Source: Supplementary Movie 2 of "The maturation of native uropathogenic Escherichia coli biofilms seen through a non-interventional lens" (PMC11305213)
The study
The authors grow biofilms of uropathogenic E. coli on agar and follow, without fixing or staining afterwards, where and when bacteria and the extracellular matrix protein curli appear.

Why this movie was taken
It is one of three repeats of a live recording of strain UPEC12 carrying a GFP plasmid. A 10 µl drop of overnight culture was dried on salt-free LB agar containing the tracer EbbaBiolight 680 and kept at 37 °C in an automated wide-field microscope (1.25x objective), imaged hourly for 72 h. Green is GFP (bacteria); red is the tracer, which fluoresces when bound to curli; grey is brightfield. Green and red together look yellow to orange. The view is part of one macrocolony. The first and last frames are single-panel; the caption also mentions separate channels, so the layout in between is unsure. Clock in h:min:s; scale bar 2 mm.

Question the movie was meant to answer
How are bacteria and curli distributed over space and time as the biofilm develops?

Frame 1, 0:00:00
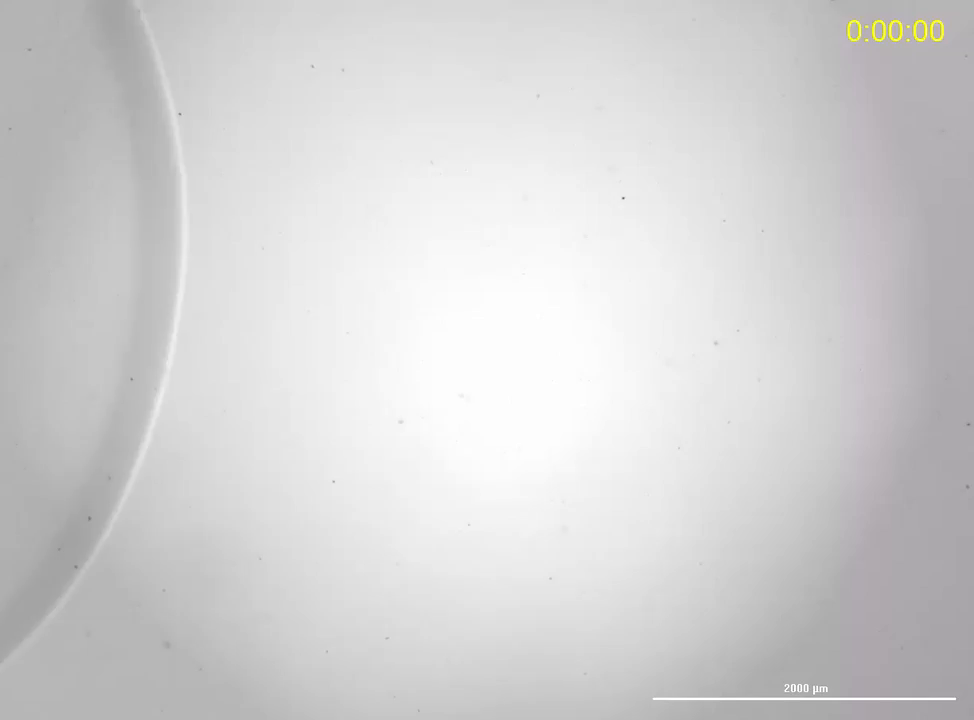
The system is a founding population of uropathogenic *E. coli* at the start of building a macrocolony on agar. The cells carry a GFP plasmid, so GFP will report where bacteria accumulate. The EbbaBiolight tracer in the agar will report curli, the amyloid fibres that bind cells into a cohesive matrix. In other work, cells export the subunit CsgA, which polymerises at the surface on CsgB. The regulator CsgD controls this, promoted by the stationary-phase factor RpoS and cyclic-di-GMP and favoured by low salt. Many laboratory strains make little curli at 37 °C, but some clinical isolates do make it. Growth and matrix production can therefore be separated, with division strongest where nutrients are fresh and curli often made where growth slows. The movie asks how that plays out across the colony.

For now, the bacteria occupy only the dried drop's footprint, whose smooth, curved edge borders bare agar into which the colony could expand. A band about 0.3 mm wide inside the edge is probably where evaporation left extra cells, though the drop's relief could also produce it. Neither GFP nor tracer signal is evident, so the inoculum is probably too thin to detect at this display setting, and no curli is detectable yet.

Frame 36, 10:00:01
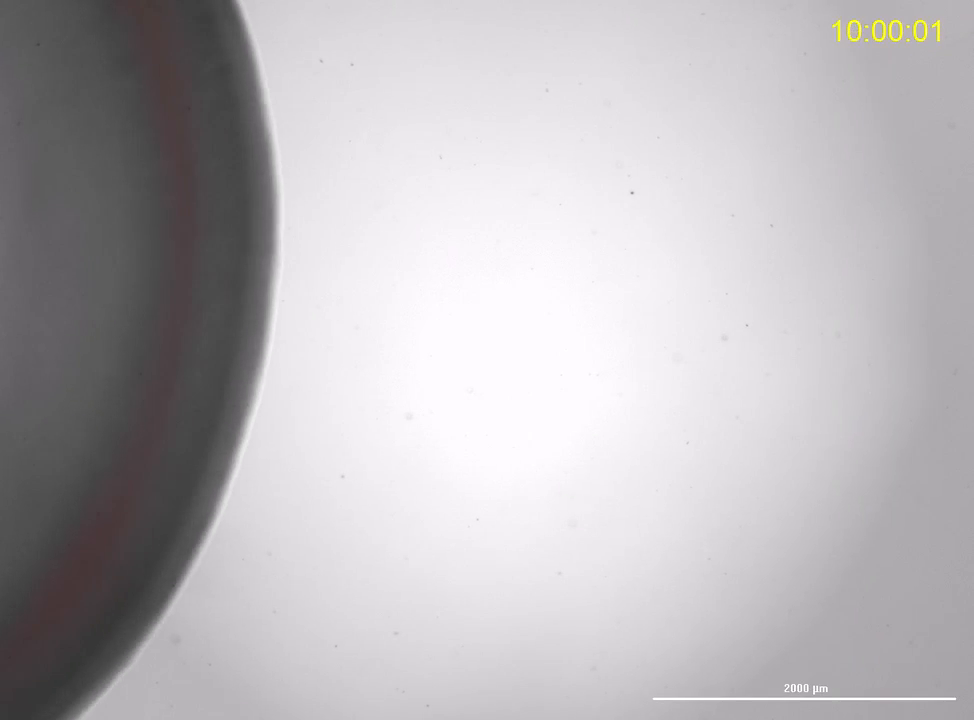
The bacteria have multiplied into a dense layer, spread over fresh agar and begun to make detectable curli. Density rose first at the footprint's rim, which was already much more opaque by 2 h, supporting the earlier idea that drying left extra cells there. The interior followed, darkening strongly by about 5 h. Meanwhile the edge advanced fairly steadily, by roughly 0.65 mm in total or 65 µm/h, and stayed smooth. That suggests growth pushing outward as a sheet, perhaps with some sliding.

A trace of GFP appears first, at 7-8 h, as a thin arc along part of the original rim, so it becomes detectable where cells are densest. The tracer follows in the same place, at most a trace at 8 h but clear at 10 h, when it outshines the GFP. Curli thus becomes detectable over the old rim, not at the advancing edge. Cells there are probably the most crowded and the earliest to exhaust local nutrients, so RpoS and CsgD could rise there first. A thicker layer would also add up more of both signals, so curli per cell is unresolved. Elsewhere GFP stays undetectable at this display setting despite dense growth.

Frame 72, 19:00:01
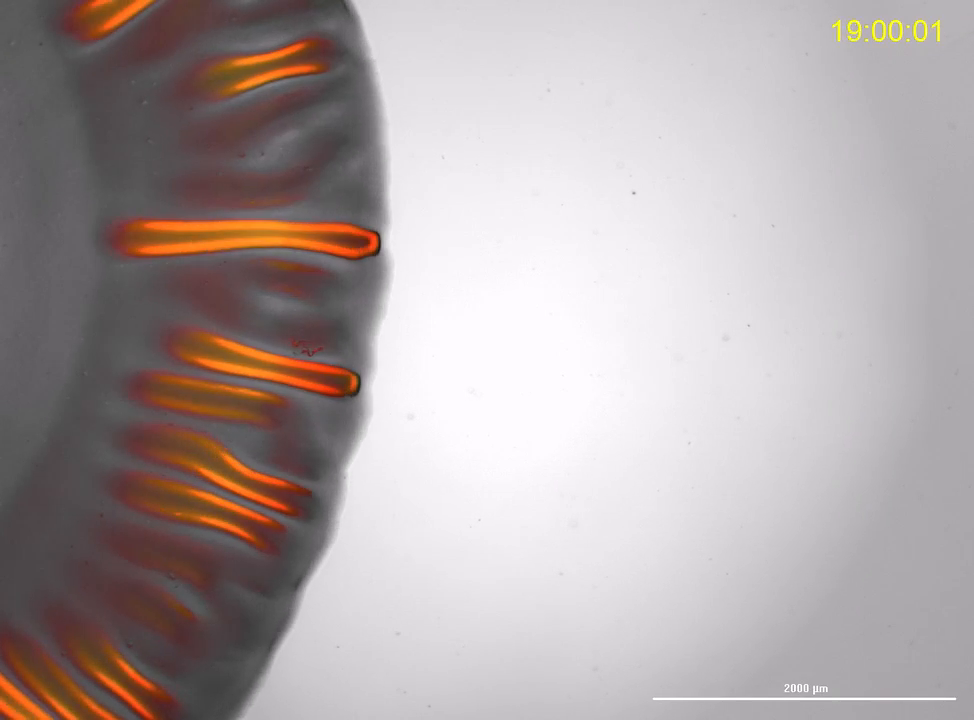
The biofilm has gone from a spreading sheet to a buckled one. Faint radial corrugations are present by 12-13 h between the curli arc and the edge; by 16 h some have become tall ridges. Between 16 and 18 h the longest nearly doubles, from about 0.8 to 1.5 mm, extending toward both centre and edge, then slows, reaching about 1.75 mm at 19 h. Radial ridges imply compression around the circumference. Probably growth adds area that friction with the agar cannot let spread, while matrix makes the layer cohesive enough to fold or lift rather than flow. Curli may not do this alone: in other work, *E. coli* with curli plus modified cellulose form many lifted radial wrinkles, while curli alone gives fewer, shallower ones (PMC12264770), and a UPEC strain called No. 12, probably this one, shows the curli- and cellulose-positive colony type (PMC8605384). The edge still advances about 80 µm/h but is now scalloped.

The curli arc has broken into radial streaks, and from 15 h GFP appears with tracer in the brightest ridges, often as paired lines along their flanks. Steep walls would stack more cells and matrix in the light path, so this jump need not mean more curli per cell; local induction could contribute. The older interior remains unwrinkled, with little tracer signal.

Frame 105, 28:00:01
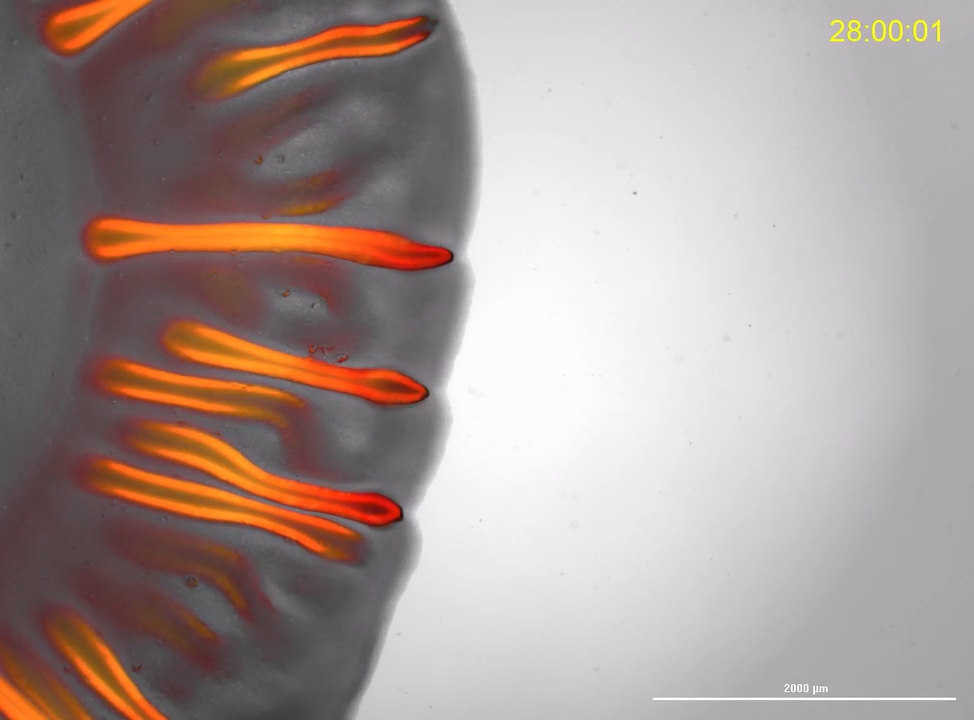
The biofilm is now lengthening its established folds more than starting new ones. The longest ridge grows from about 1.8 to 2.4 mm, mostly at its outer end, keeping pace with an edge that advances roughly 60-70 µm/h. Another ridge gains a tall tip near the edge between 20 and 22 h. Surface specks near mid-ring drift outward only about 0.07-0.15 mm, the outer ones most, and have almost stopped by 28 h, while the edge moves about 0.6 mm. Most new area therefore arises in the outer band, where new material probably feeds the fold tips. The edge is notched beside the tips and bulges between them, perhaps because folding diverts material upward. The longest ridge also extends about 0.2 mm inward and stops by 25 h, some 0.6 mm inside the original drop edge, so folding involves part of the old footprint.

Older ridge segments gain GFP, and their paired flank lines partly merge, probably as walls draw together or thicken. Their tracer signal reaches the display's limit by about 24 h, so any further curli gain there would be hidden. New tips are tracer-dominated, so curli becomes detectable there before GFP. GFP could lag through slow accumulation or oxygen-limited maturation, but display thresholds alone could produce this. Valleys stay weakly labelled but gain tracer, and the interior remains faint.

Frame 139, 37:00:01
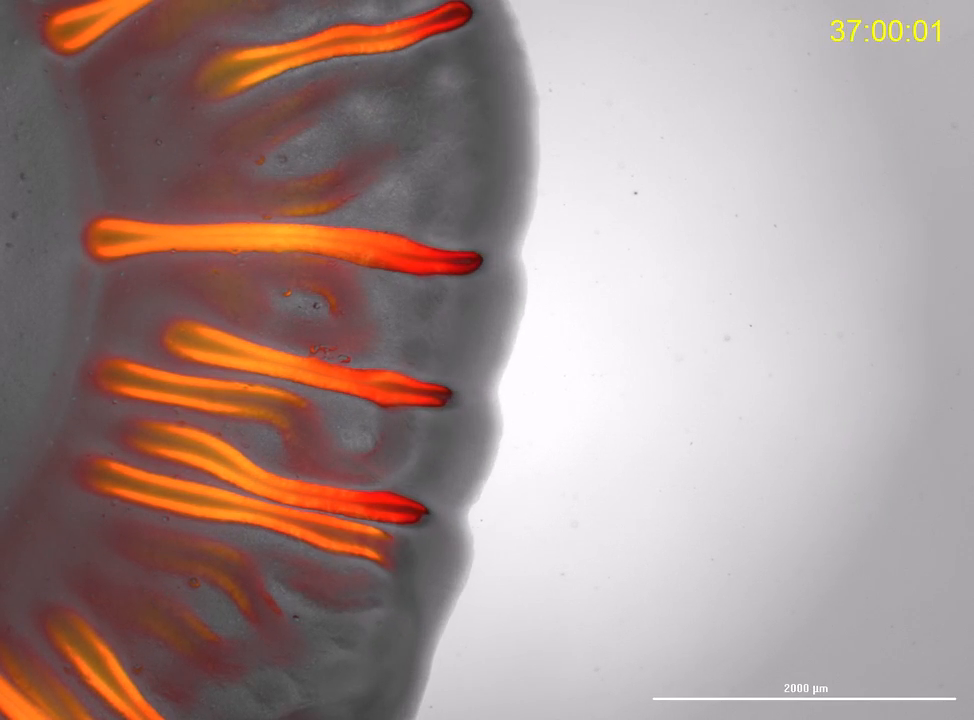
The biofilm is still expanding but is now folding less. The edge advances about 0.36 mm in 9 h, slowing from roughly 50 to 35 µm/h, and the longest ridge adds only about 0.2 mm, mostly before 34 h. Ridge tips therefore no longer keep pace with the edge: the flat margin ahead of the longest ridge widens from about 0.13 to 0.28 mm. Specks in the middle of the folded zone now stay put, so that ring has stopped spreading and the advance comes from the outer band. Slower growth, perhaps from nutrient depletion or drying agar, would reduce the compression driving folds, and the young margin may lack enough matrix to buckle. Notches persist opposite the tips, so existing folds still shape the advancing front.

Tracer signal strengthens in the valleys, by about half beside the longest ridge, and newly appears as a curved band linking two ridges. Curli thus becomes detectable outside tall folds too, though slight relief could contribute. In the older ridge segments GFP has levelled off; tracer there is at the display's limit, so curli change cannot be judged. Tips already present at 28 h brighten in tracer and remain tracer-dominated, which weakens simple GFP delay; lower expression, plasmid loss or display limits remain possible.

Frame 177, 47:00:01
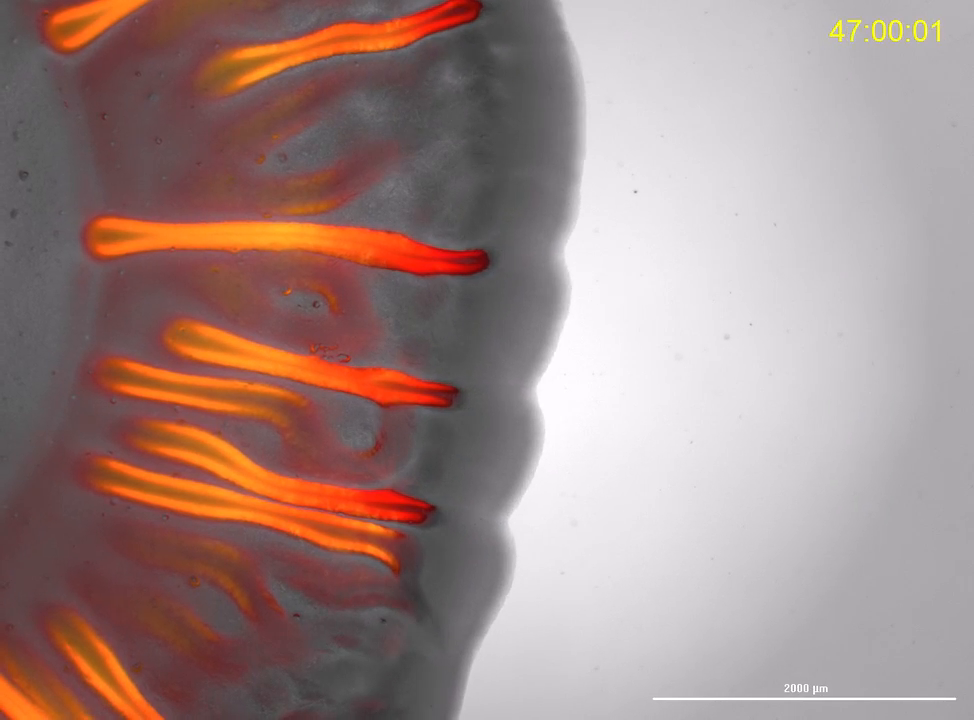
The biofilm has largely separated spreading from folding: bacteria still colonise fresh agar, but the major folds have nearly stopped growing. The edge advances about 0.3 mm, around 30 µm/h, only slightly slower than before, while the longest ridge adds about 0.04 mm, so the flat margin ahead of it doubles to roughly 0.5 mm. The margin remains essentially without tracer signal, even where the edge stood 10 h ago. This fits the idea that its cells make too little curli to build a stiff, foldable sheet, though a thin layer could hide some signal and weaker compression could also spare it.

The notches travel outward with the front, still aligned with the distant tips. The front may inherit its shape from earlier folding rather than being held back directly by the tips.

Behind the margin, matrix maturation continues modestly: tracer strengthens in several valleys and in a small curved fold between ridges, and one shorter ridge extends a bent, curli-positive tip about 0.1 mm. GFP changes little.

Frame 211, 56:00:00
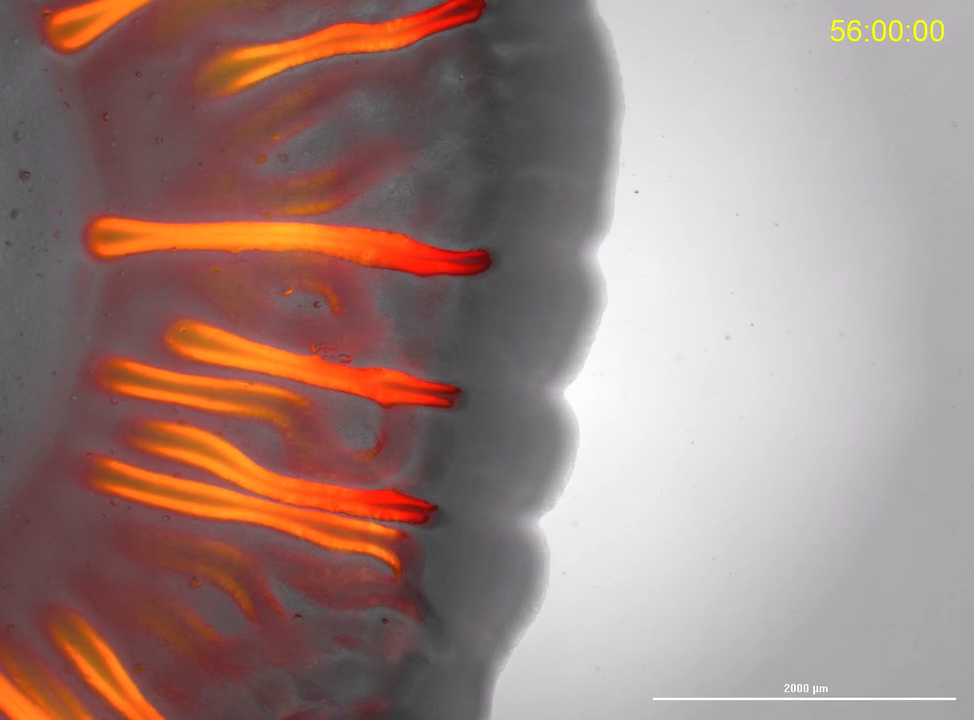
The colony continues as two zones: a margin still gaining ground and a folded, curli-rich interior that is nearly static. The edge advances about 0.2-0.25 mm, or 25 µm/h, slightly slower than before, while the longest ridge adds only about 0.02 mm, so the flat margin ahead of it widens to roughly 0.7 mm. Bulges gain slightly more ground than most notches. The front therefore keeps its scallops without new folding, probably because cells at convex stretches reach more fresh agar.

Curli becomes faintly detectable farther out in some valleys, as weak patches on either side of the longest ridge, but still behind the ridge tips. Ground occupied by 37 h just beyond the tips still shows no clear tracer 19 h later, whereas the original rim was positive by 10 h. Age alone therefore does not set curli accumulation. The margin is opaque with cells, so local nutrients, oxygen or crowding may limit curli; a thinner layer could still hide some. GFP is essentially unchanged.

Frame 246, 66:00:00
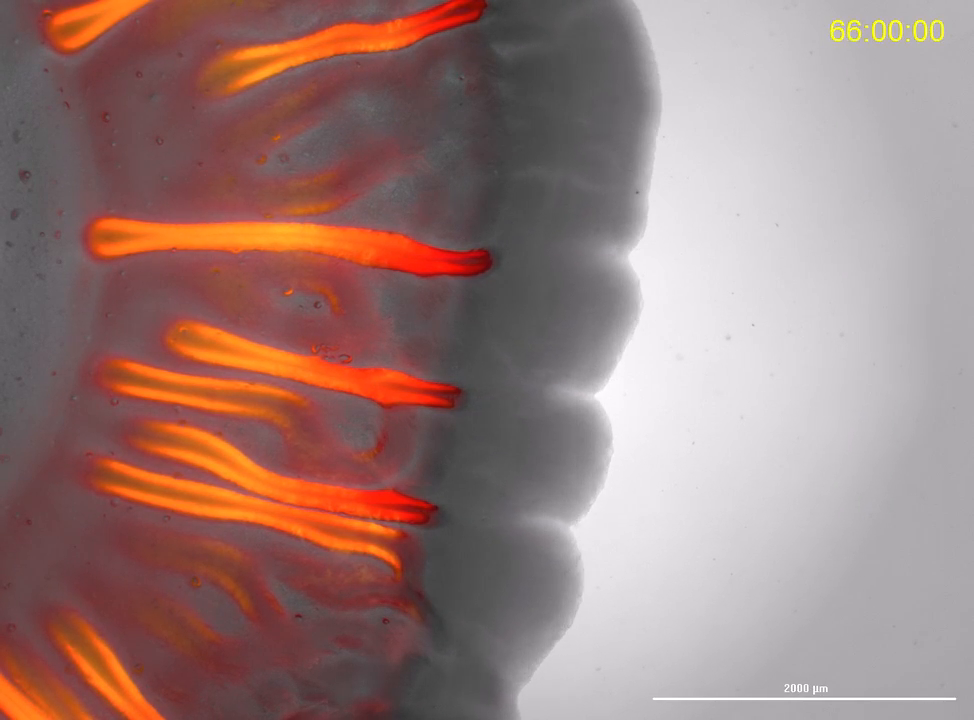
The bacteria at the margin keep colonising agar while the folded interior is mechanically arrested. The front gains about 0.2-0.24 mm in 10 h, close to the previous rate, so its slowdown is levelling off rather than heading to a stop; edge cells probably still draw nutrients from agar ahead. It reaches and passes a speck that stays fixed on the agar, confirming real spreading. The longest ridge gains no measurable length, so the flat margin ahead of it widens to about 0.9 mm.

Bulges gain only slightly more than notches, but the clefts sharpen and some trail inward as paler seams. Neighbouring bulges are probably rounding out and meeting along lines with fewer cells, although refraction at sloping sides could also lighten them.

Curli is still maturing without further folding. The faint tracer patches in the valleys on either side of the longest ridge roughly double or more in strength, and on one side they become detectable about 0.35 mm farther out, reaching the level of the ridge tip. They then meet a sharp limit: beyond it the margin still lacks clear tracer signal. GFP is essentially unchanged. Delayed curli gain in settled valleys beside continued growth without detectable curli further separates expansion from matrix accumulation.

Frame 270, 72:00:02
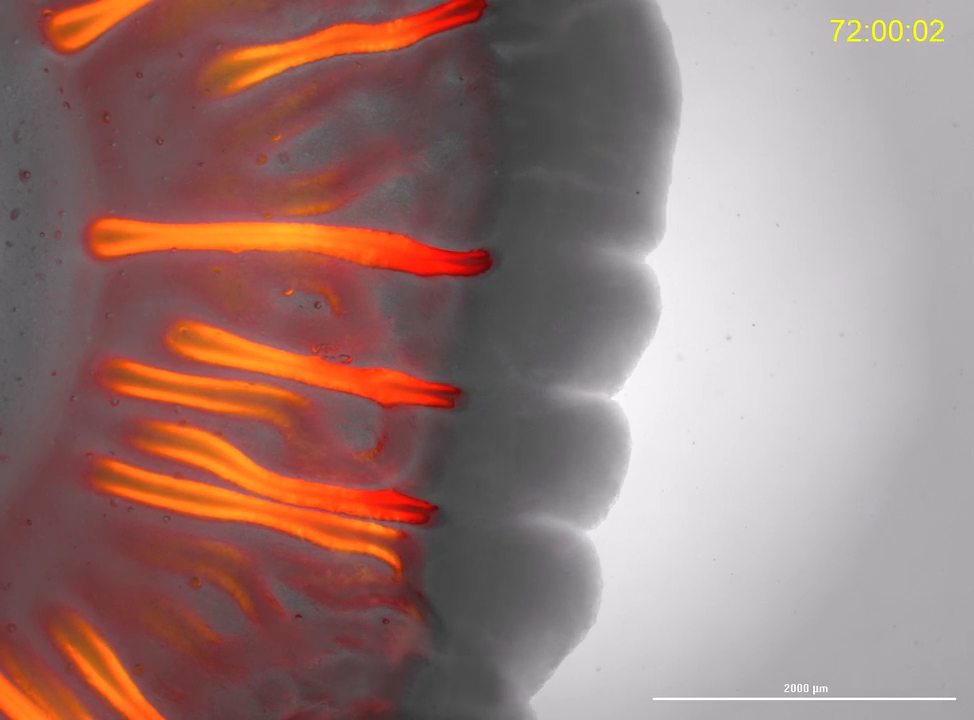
The biofilm ends the recording still spreading but without detectable new folding. The front gains another 0.11-0.14 mm in 6 h, about 20-23 µm/h and nearly the previous pace, so bacteria at the edge have not run out of usable agar. The longest ridge adds no measurable length, leaving about 1 mm of flat margin ahead of it. A speck fixed on the agar is now well inside the colony yet has not moved, so the advancing cells covered it without pushing it along.

Bulges and most notches advance almost equally, and the clefts lengthen slightly as paler seams, probably marking where neighbouring lobes abut.

Tracer rises only slightly, mainly near the outer limit of the folded zone; GFP is unchanged. Curli thus became detectable over the original rim, then strongest in the folds, and remains undetected in the dense late margin. Growth conditions during expansion may explain this, but thickness and display limits prevent a per-cell conclusion.

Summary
A dried drop of UPEC grows into a macrocolony in which division supplies area and matrix, probably curli with cellulose, supplies the cohesion that lets the sheet buckle. At 0 h neither marker is detectable. The drop's rim thickens first, by 2 h; it shows a trace of GFP at 7-8 h and a clear curli arc at 10 h, while the edge advances about 65 µm/h. Radial corrugations appear by 12-13 h and become tall, curli-bright ridges by 16-19 h. Most lengthen outward until about 34-37 h, the longest from 1.8 to 2.6 mm, then nearly stop. Its inner end lies about 0.6 mm inside the original drop edge, those of several others 0-0.4 mm inside, so folding also involves the outer footprint. The front peaks near 80 µm/h and slows to 20-25 µm/h but never stops, gaining 3.0-3.4 mm in total. Mid-ring specks are fixed from about 28 h, so late growth is confined to the outer band. From 37 to 72 h it adds a dense, flat, lobed margin without detectable tracer, while valley curli keeps rising behind it.

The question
Partly answered. Curli distribution is fairly clear: it is first detected near the original rim (8-10 h), concentrates in radial ridges (19 h), follows them outward (37 h), then fills valleys weakly up to about the ridge tips (56 and 72 h). The central footprint stays weakly labelled and the late margin unlabelled. Bacterial spread is clear too, but from brightfield: the 0, 19, 37, 56 and 72 h frames show continuous expansion. GFP maps the bacteria poorly, because it is evident mainly in folds while dense layers elsewhere look empty of it. The other two repeats also show curli-bright radial ridges followed by a flat margin without visible tracer. They lack the early rim arc, and their valleys carry much less tracer, so those features are less general. Fold thickness, tracer saturation in older ridges and the lack of separate channels prevent measuring curli per cell.

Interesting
1. The fold and curli zone ends near where the edge stood at about 30 h, and ground colonised later stays unlabelled for over a day, in all three repeats for the flat margin. Elsewhere, *E. coli* matrix begins closely behind the colony rim (PMC6119863). Cells may have switched to growth without curli (moderate confidence); a thin layer or poor tracer access could mimic this. Test with a *csgBA* reporter, stained cross-sections and fresh tracer added late.

2. Notches stay roughly aligned with ridge tips and deepen into clefts after folding stops. Early folds may set the front's later shape (alignment: high confidence; cause: low). Test with a *csgA* mutant, by cutting young ridges, and with mixed colour-tagged cells to see whether lobes are separate lineages.

3. The outermost ridge tip gains tracer for 40 h yet shows no GFP above background, even where tracer is not saturated, so masking by tracer is a weak explanation. Plasmid loss, low expression or oxygen limitation could explain it (low confidence). In another repeat GFP precedes tracer in the ridges, so the order of the two signals is not fixed. Test by plating sampled tips for plasmid retention, with a chromosomal reporter, and with separate calibrated channels.

